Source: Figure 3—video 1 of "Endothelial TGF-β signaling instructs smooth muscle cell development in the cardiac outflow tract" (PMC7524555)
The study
The authors remove or block the TGF-β receptor Alk5 in zebrafish embryos and larvae and examine the outflow tract (OFT), which connects the heart to the great arteries, and the behaviour of its endothelial cells.

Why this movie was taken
It is the control (DMSO from 36 hpf) for a matching movie with an Alk5 inhibitor. The fish is live Tg(fli1a:Kaede), with the photoconvertible protein Kaede in endothelial cells. OFT endothelium was photoconverted with a 405 nm laser at 54 hpf; the text suggests the distal OFT, between the aortic arches, but the caption does not say. Magenta: photoconverted cell; grey: presumably unconverted Kaede. The thin coloured line appears to be the cell's track, coded by the time bar (blue early, red late). Single panel, "OFT" labelled. Confocal stacks every 45 min for 18 h, labelled 56-74 hpf; the printed clock runs from 0 to about 16 h. The scale bar reads 15 µm at first and 10 µm at the end, so magnification changes.

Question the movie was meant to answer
What do the position and shape of a photoconverted OFT endothelial cell do over this period in a control fish?

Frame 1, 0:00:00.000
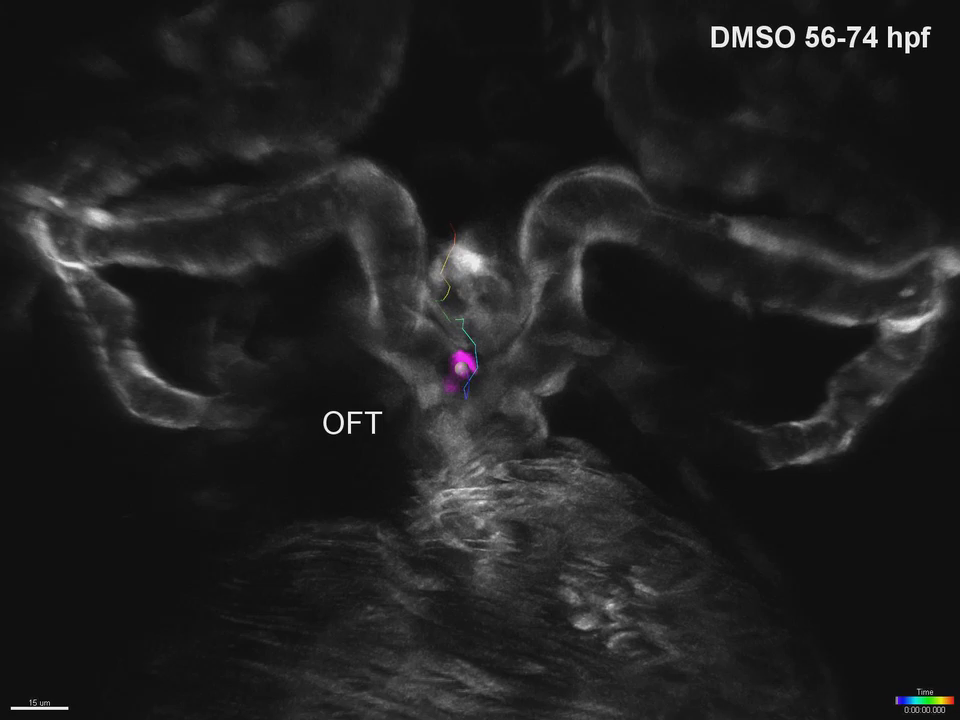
The outflow tract (OFT) carries blood from the ventricle into the paired aortic arch arteries. Its endothelium lines the lumen, facing the pulse and shear of each beat, and in zebrafish generally it becomes surrounded by smooth muscle and matrix that make the wall elastic. Alk5 is a TGF-β receptor whose contribution to this endothelium the study tests. This vehicle-treated fish supplies the baseline: where an OFT endothelial cell goes, and what shape it takes, with Alk5 uninhibited.

Endothelial Kaede outlines a connected vascular tree, with the arch arteries curving symmetrically away from the midline and the OFT narrowing toward the heart. The streaked ventricular signal probably comes from the heart beating during the scan, so the OFT is presumably already under pulsatile load.

The photoconverted cell sits in the distal OFT, just below where the arch vessels converge. It is compact, roughly 8 µm across, with a fainter patch on its heart-facing side that could be part of the same cell or a weakly converted neighbour. The pale sphere is probably the tracking marker, not a nucleus. The track drawn ahead leads away from the ventricle, but no movement has been seen yet, and growth or drift of the whole tissue could contribute to that path.

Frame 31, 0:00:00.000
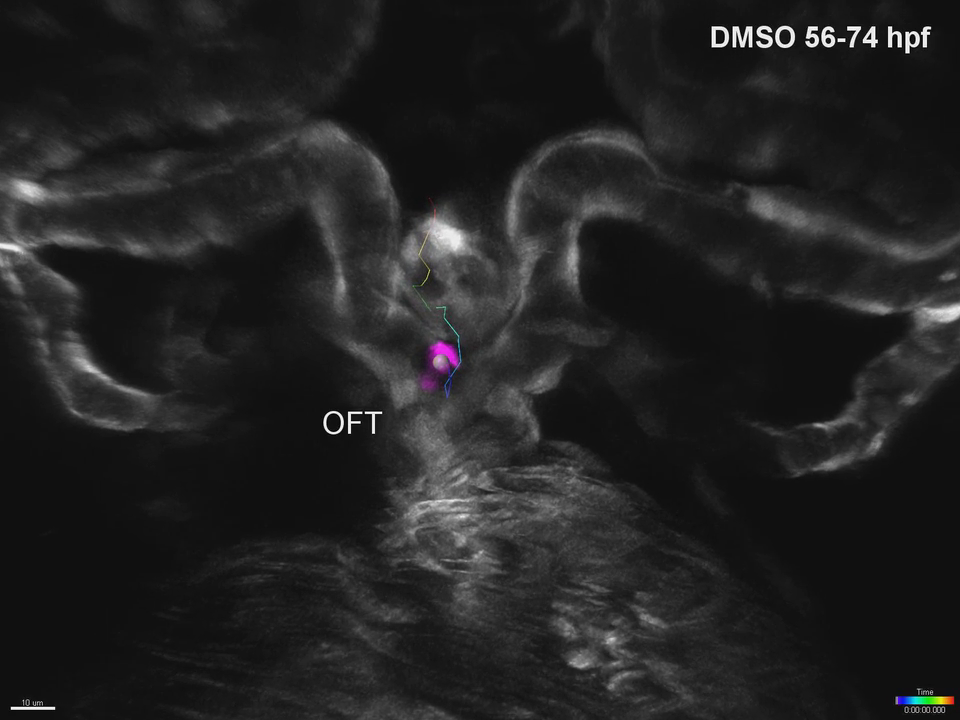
The system has not visibly changed: the clock still reads zero, and the OFT, arch arteries and ventricle keep the same form and relations while the view enlarges. The apparent spreading of the arch vessels is magnification, not growth. The photoconverted cell is still compact, about 7-8 µm across, in the distal OFT with the fainter patch on its heart-facing side, so this remains the baseline.

One refinement to the earlier note: the path drawn ahead does not lead straight away from the ventricle. Its earliest part makes a short dip toward the heart before turning toward the arches. In projection it ends some 35-40 µm from the cell, several cell diameters away. If the coming frames bear this out, that would be about 2 µm per hour net over 16 h, slow enough for endothelial migration within the lining or for tissue growth carrying the cell along. Its position relative to the arch roots will help separate the two.

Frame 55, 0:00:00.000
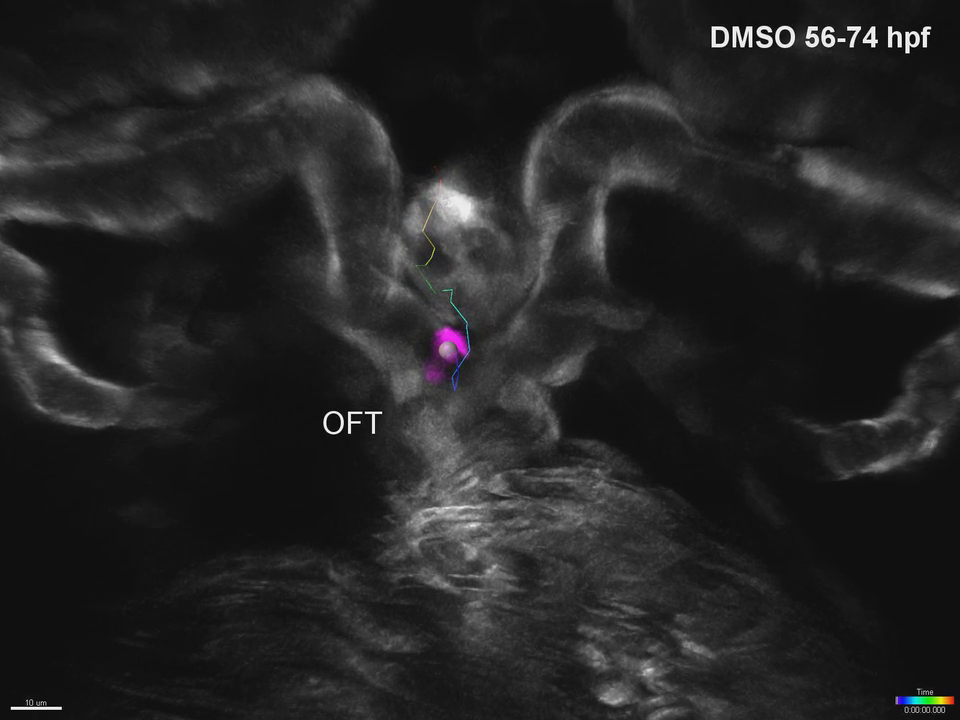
The endothelium has not visibly changed: the clock still reads zero, and the photoconverted cell, arch roots and ventricle keep the same relations while the magnification rises. The cell remains compact, about 7 µm across, with no protrusion that would suggest it has begun to spread or migrate, and the fainter converted patch still lies on its heart-facing side.

The closer view gives a useful landmark. The later part of the plotted path overlies the strongly Kaede-positive endothelium between the two arch vessels, and its end lies at or just beyond the far edge of that patch. If the cell later passes this patch while the patch keeps its place between the arch roots, it will have moved relative to neighbouring endothelium. If both shift together, growth or drift of the tissue is the likelier cause. Because this is a projection, the cell and the patch could still lie at different depths.

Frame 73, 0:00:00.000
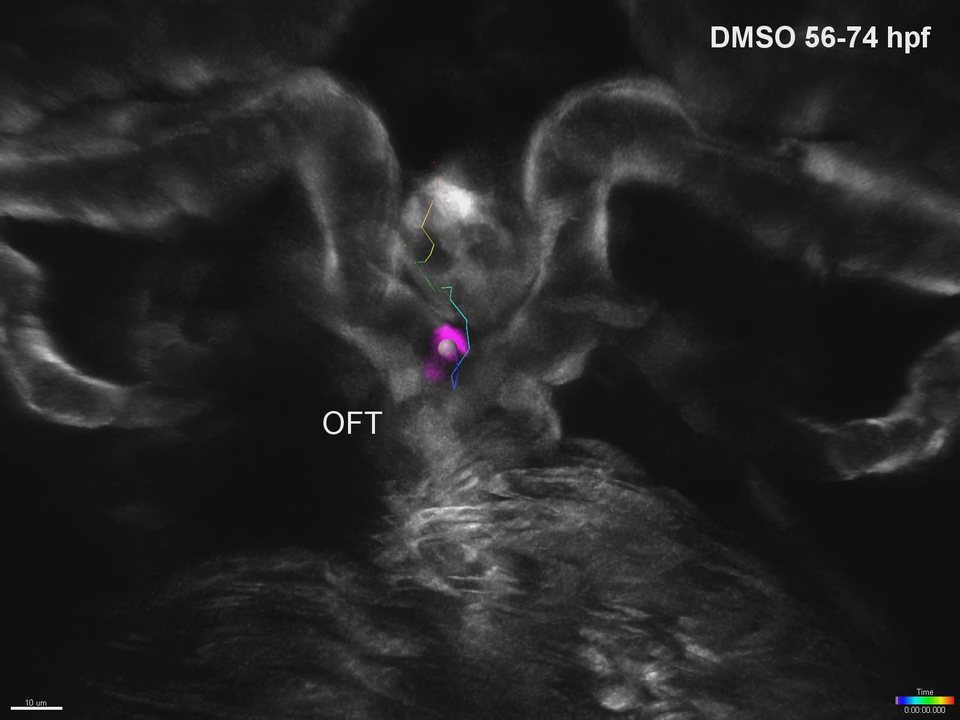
The endothelium has not visibly changed. The clock still reads zero, and the converted cell, the arch roots and the strongly Kaede-positive patch between them keep their relations and shapes, so this is still the starting state and says nothing yet about migration.

The resting view does suggest a caution about the path to come. Its early dip toward the ventricle spans about 8 µm, roughly one cell width, and soon reverses. A cell crawling along the lining could do that, but so could an OFT wall caught at different phases of the heartbeat in successive stacks, or small shifts of the whole fish. The sustained later run toward the arches would therefore be the stronger evidence for directed displacement, provided the arch roots stay put while the cell advances.

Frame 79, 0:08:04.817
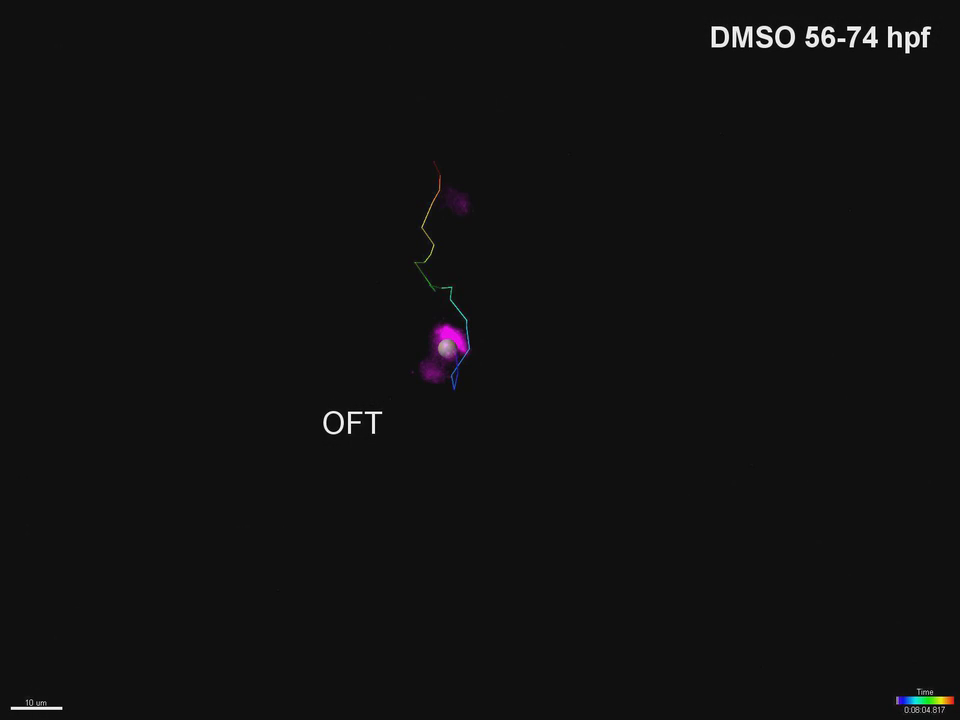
The converted endothelial cell shows no visible migration or spreading here: its bright body is still compact, about 7-8 µm across, in the same place and with the same outline. The clock reads only about 8 minutes, and stacks were taken 45 minutes apart, so this is probably still the first image with the unconverted Kaede hidden. An unchanged cell is what that would give, and it says nothing about whether the cell pauses.

Converted Kaede alone now shows the dimmer heart-facing patch joined to the bright body by faint signal, which slightly favours a thin part of the same cell over a separate neighbour, though the two could simply touch or overlap in depth. If the patch does belong to the cell, its full length is about 12 µm rather than 7-8 µm. A second faint patch lies near the path's end, exactly where the strongly Kaede-positive endothelium was. It is probably spectral bleed-through or slight stray conversion there, not the tracked cell or a daughter having arrived.

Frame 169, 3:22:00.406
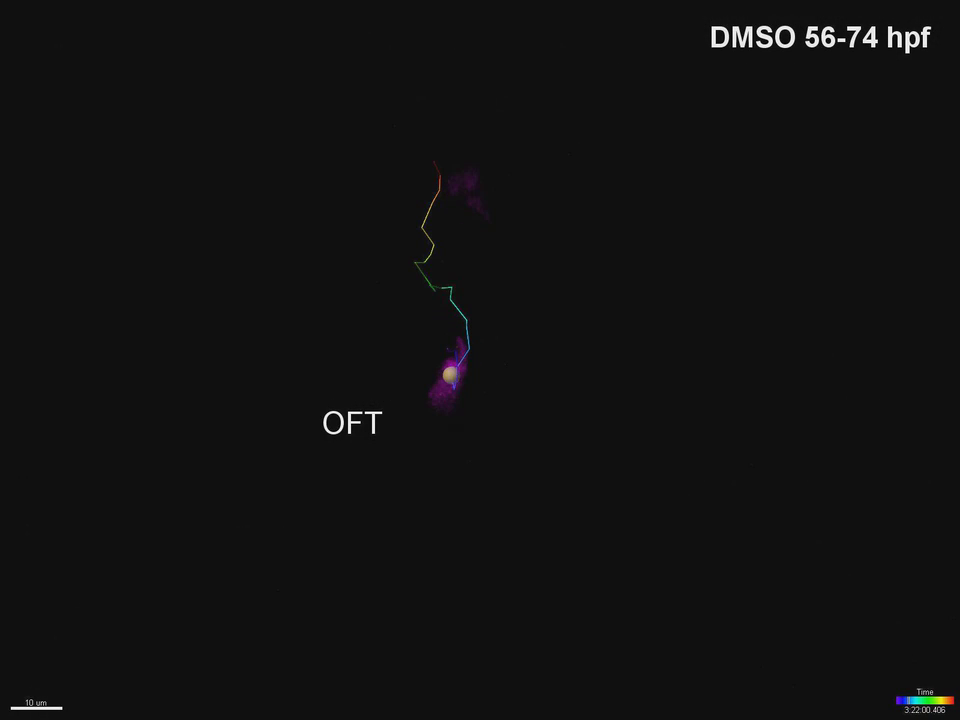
The converted endothelial cell stretches along the OFT axis before making any net advance toward the arches. Its bright body and fainter heart-facing patch, together about 12 µm long at the start, merge into one tapered form about 15 µm long, strengthening the case that both belonged to one cell. The heart-facing end extends about 5 µm while the arch-facing tip shifts the same way by only about half that, so the centre's dip of about 8 µm by 2:43 is partly lengthening; about 3 µm is recovered by 3:22. Neighbouring Kaede near the arches does not follow the dip, arguing against simple whole-fish drift, though local wall motion with the heartbeat remains possible.

The cell's projected area does not grow as it lengthens, and its summed converted Kaede falls by more than half. Spreading into a thinner sheet would conserve that sum, so it does not account for the dimming; bleaching, or the cell sinking or tilting in depth, is likelier. Axial elongation could reflect cytoskeletal remodelling under flow, passive stretch of the wall, or the start of migration.

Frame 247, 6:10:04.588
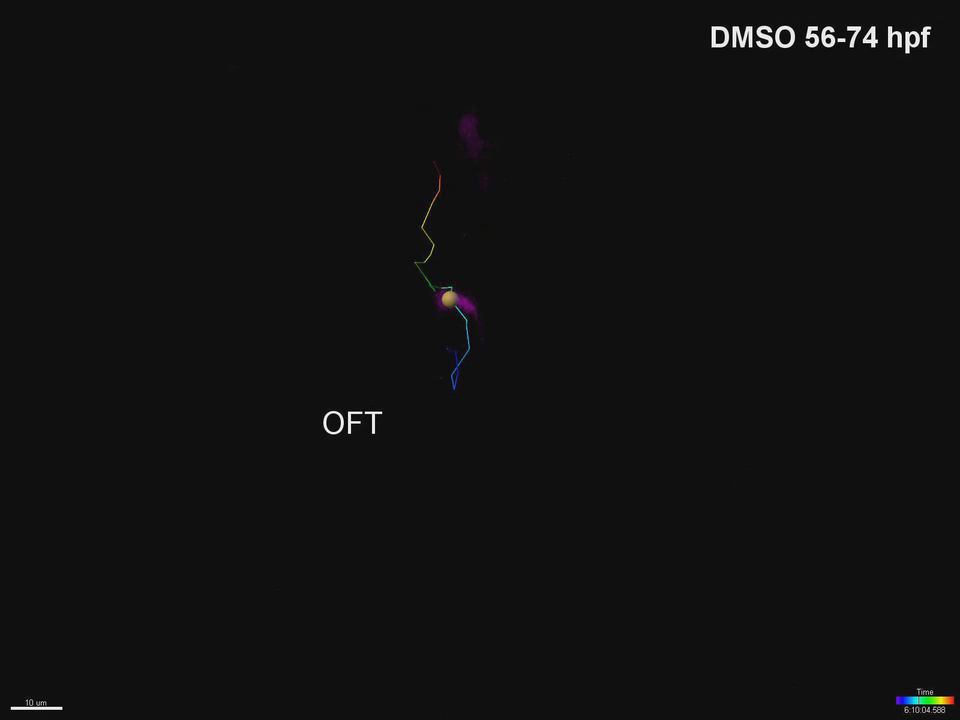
The converted endothelial cell now advances toward the arches through an extend-then-retract sequence. It first narrows to a strand roughly 15 µm long and 3-4 µm wide, with its arch-facing end leading. The trailing bulk then draws forward, leaving a bent cell about 10 µm long by 6:10. Its front gains about 9 µm and its rear about 15 µm, the rear mostly in the second half. This resembles endothelial migration, where actin-driven protrusion and new adhesions are typically followed by actomyosin-driven rear retraction; none of that machinery is labelled here.

The marker moves about 15 µm, near 5 µm per hour, but ends up over the leading part, so the track partly records shape change. The faint arch-side patch also shifts about 10 µm the same way, so tissue growth or drift probably carries the cell too, and the patch cannot serve as a fixed landmark. Shared motion would not explain the shape cycle. The gap between them closes by about 5 µm here, but that only makes up ground lost while the cell dipped heartward: since the start the patch has moved about 13 µm and the cell about 10 µm, so the cell has not yet gained on the tissue ahead.

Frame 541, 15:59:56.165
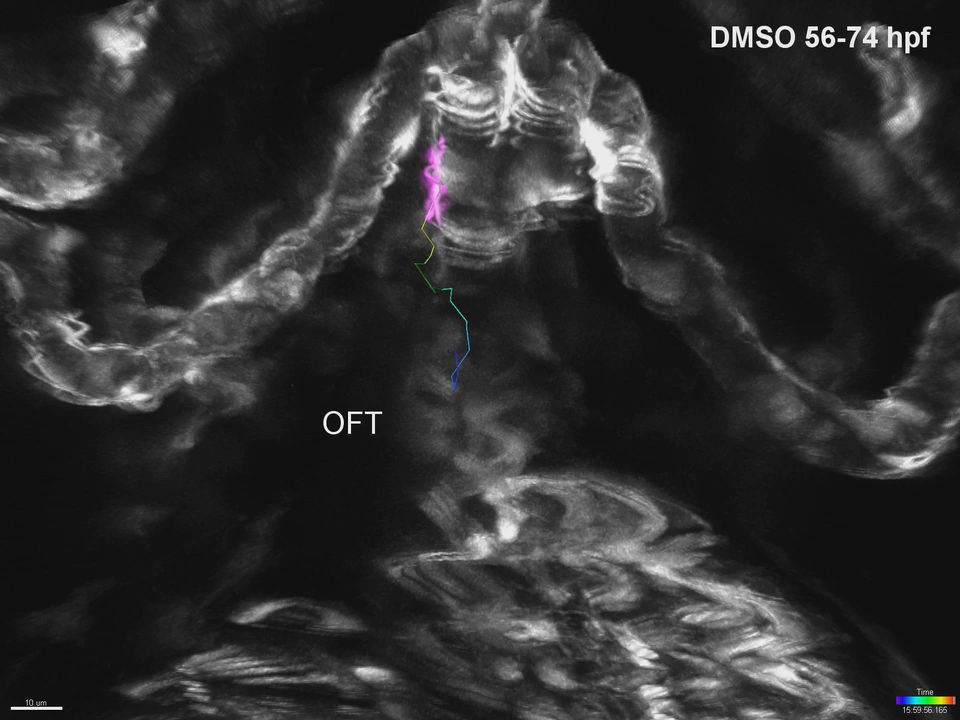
By 16 h the converted endothelial cell has reached the junction of the distal OFT with the arch arteries, lying as a strand about 18 µm long and 5 µm wide along one side wall. Between about 7 and 9 h it makes little headway and opens from its bent shape into a broad wedge about 10 µm long. It then lengthens along the OFT axis, at one stage with a forked arch-facing tip, and makes its steadiest run, about 5 µm per hour, between roughly 12:30 and 14:20. Since 6:10 it has gained about 24 µm, and about 34 µm net, near 2.1 µm per hour. Zebrafish aortic endothelium also elongates along flow at this age [PMC11392406], so a flow response is plausible, as is renewed migration.

Tissue transport is a strong alternative. The faint patch near the arches keeps moving ahead, to about 25 µm from its start by 8 h against about 12 µm for the cell, before it fades from view. The endothelium beyond the cell was therefore being displaced faster than the cell itself over that period.

The cell's signal keeps falling until about 7 h and then recovers past its starting level. Spent Kaede cannot return without new conversion, so much of the dimming was probably depth or orientation; a thin cell on a side wall is now seen nearly edge-on, which may also make it look narrower than it is. Looped edges and repeated contours in the nearby wall probably reflect pulsation, not protrusions. Overlapping daughters cannot be excluded.

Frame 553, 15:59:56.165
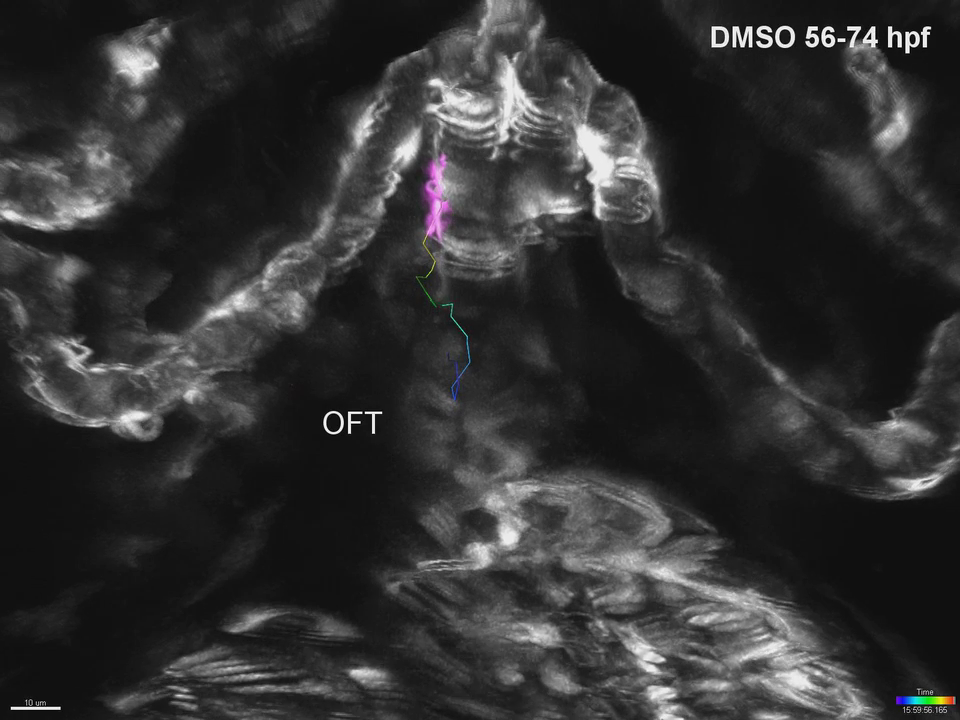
The endothelium has not visibly changed. The clock still reads 16 h, and the vessels shift by different amounts as the final image is viewed from a slightly different angle and about 4% wider, so the lower position of the arch arteries and converted cell, over a ventricle that hardly shifts, is not retreat or tissue movement. The converted cell remains a strand about 18 µm long.

The tilt does help place the cell. It stays against the side wall of the distal OFT, which supports its lying in or beside the lining there rather than merely overlapping it in projection, although the tilt is too small to prove it.

The arch root on the opposite side shifts less than the cell, so they probably lie at different depths. Apparent gaps between the cell and arch endothelium therefore depend partly on viewing angle. Arrival near the arches is clear, but migration versus transport by growing tissue remains unresolved.

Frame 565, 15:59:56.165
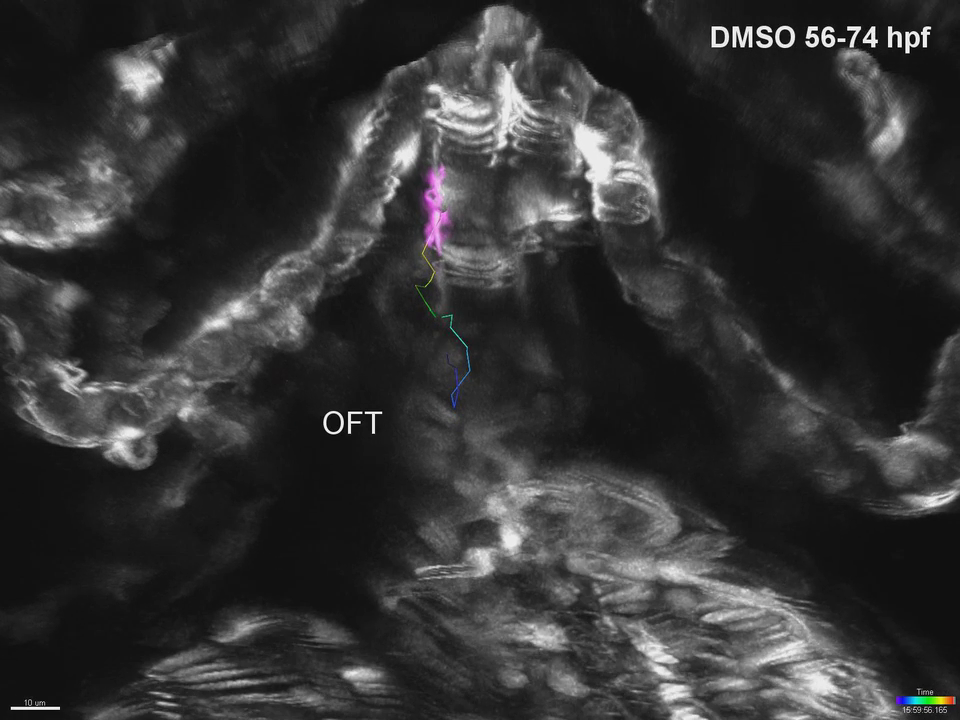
The endothelium has not visibly changed: the clock still reads 16 h while the same image tilts further, so the apparent descent of the cell and arch arteries is a change of viewpoint. The converted cell keeps its slender form, about 18 µm long.

The converted cell shifts by about 2 µm in this view, roughly as much as the neighbouring heart-side wall of the distal chamber, while the opposite arch root barely moves. The cell therefore probably lies at a similar depth to that wall, which adds support for its being in the distal OFT lining.

The very start of its path hardly shifts, while the bottom of the early dip and the stretch beyond it shift nearly as much as the cell. The cell therefore probably changed depth mainly in its first steps, by moving around the curved wall, by movement of the tissue, or by the fish settling between early stacks. The earlier figures of 34 µm net and 2.1 µm per hour are thus projected distances, and the true three-dimensional displacement could be larger.

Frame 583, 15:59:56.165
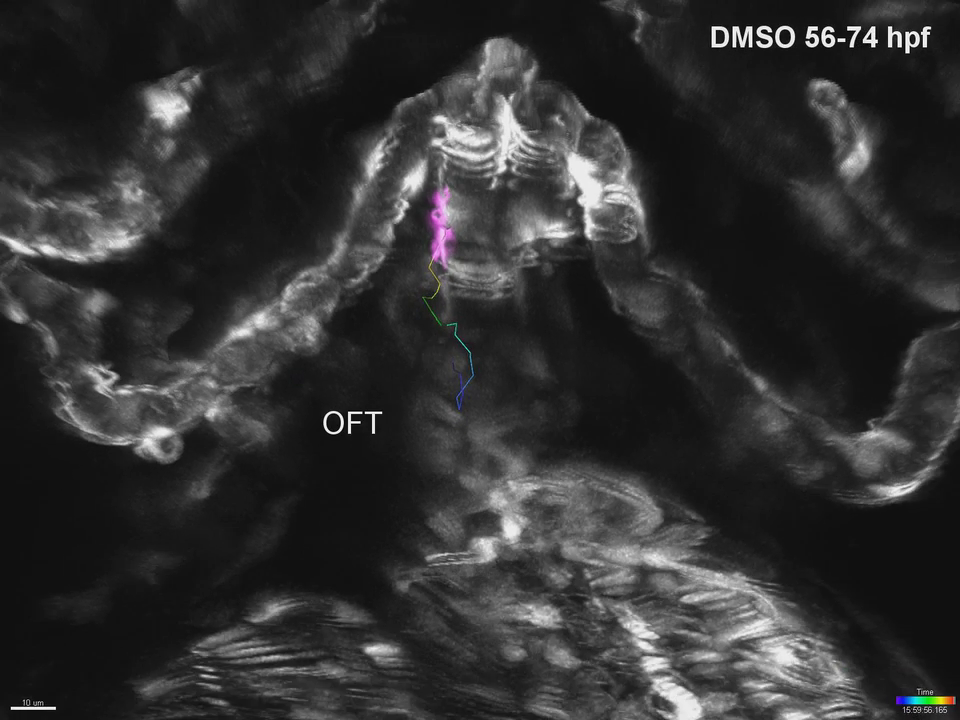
The endothelium has not visibly changed: the clock still reads 16 h, and the cell, arch arteries and ventricle shrink together by about 8%, matching the scale bar, so the view is simply widening. The converted cell is still a strand about 18 µm long against the distal OFT side wall. That is more than twice the width of its bright starting body, but only about one and a half times its starting length if the faint heart-facing patch was part of it.

The wider view shows continuous arch arteries on both sides, and the ventricle still carries motion streaks. The cell's elongation and displacement therefore probably occurred in a vascular bed that was intact and pulsing, as a control should be.

From the start of the track to the cell's centre is about 30 µm in this tilted view, against about 33 µm before the tilt, about 34 µm by the marker and about 36 µm to the end of the drawn path. About 30-36 µm is therefore a fair projected range. The final shape alone cannot say whether the cell crawled or was carried by growing tissue, and one cell cannot represent the whole lining.

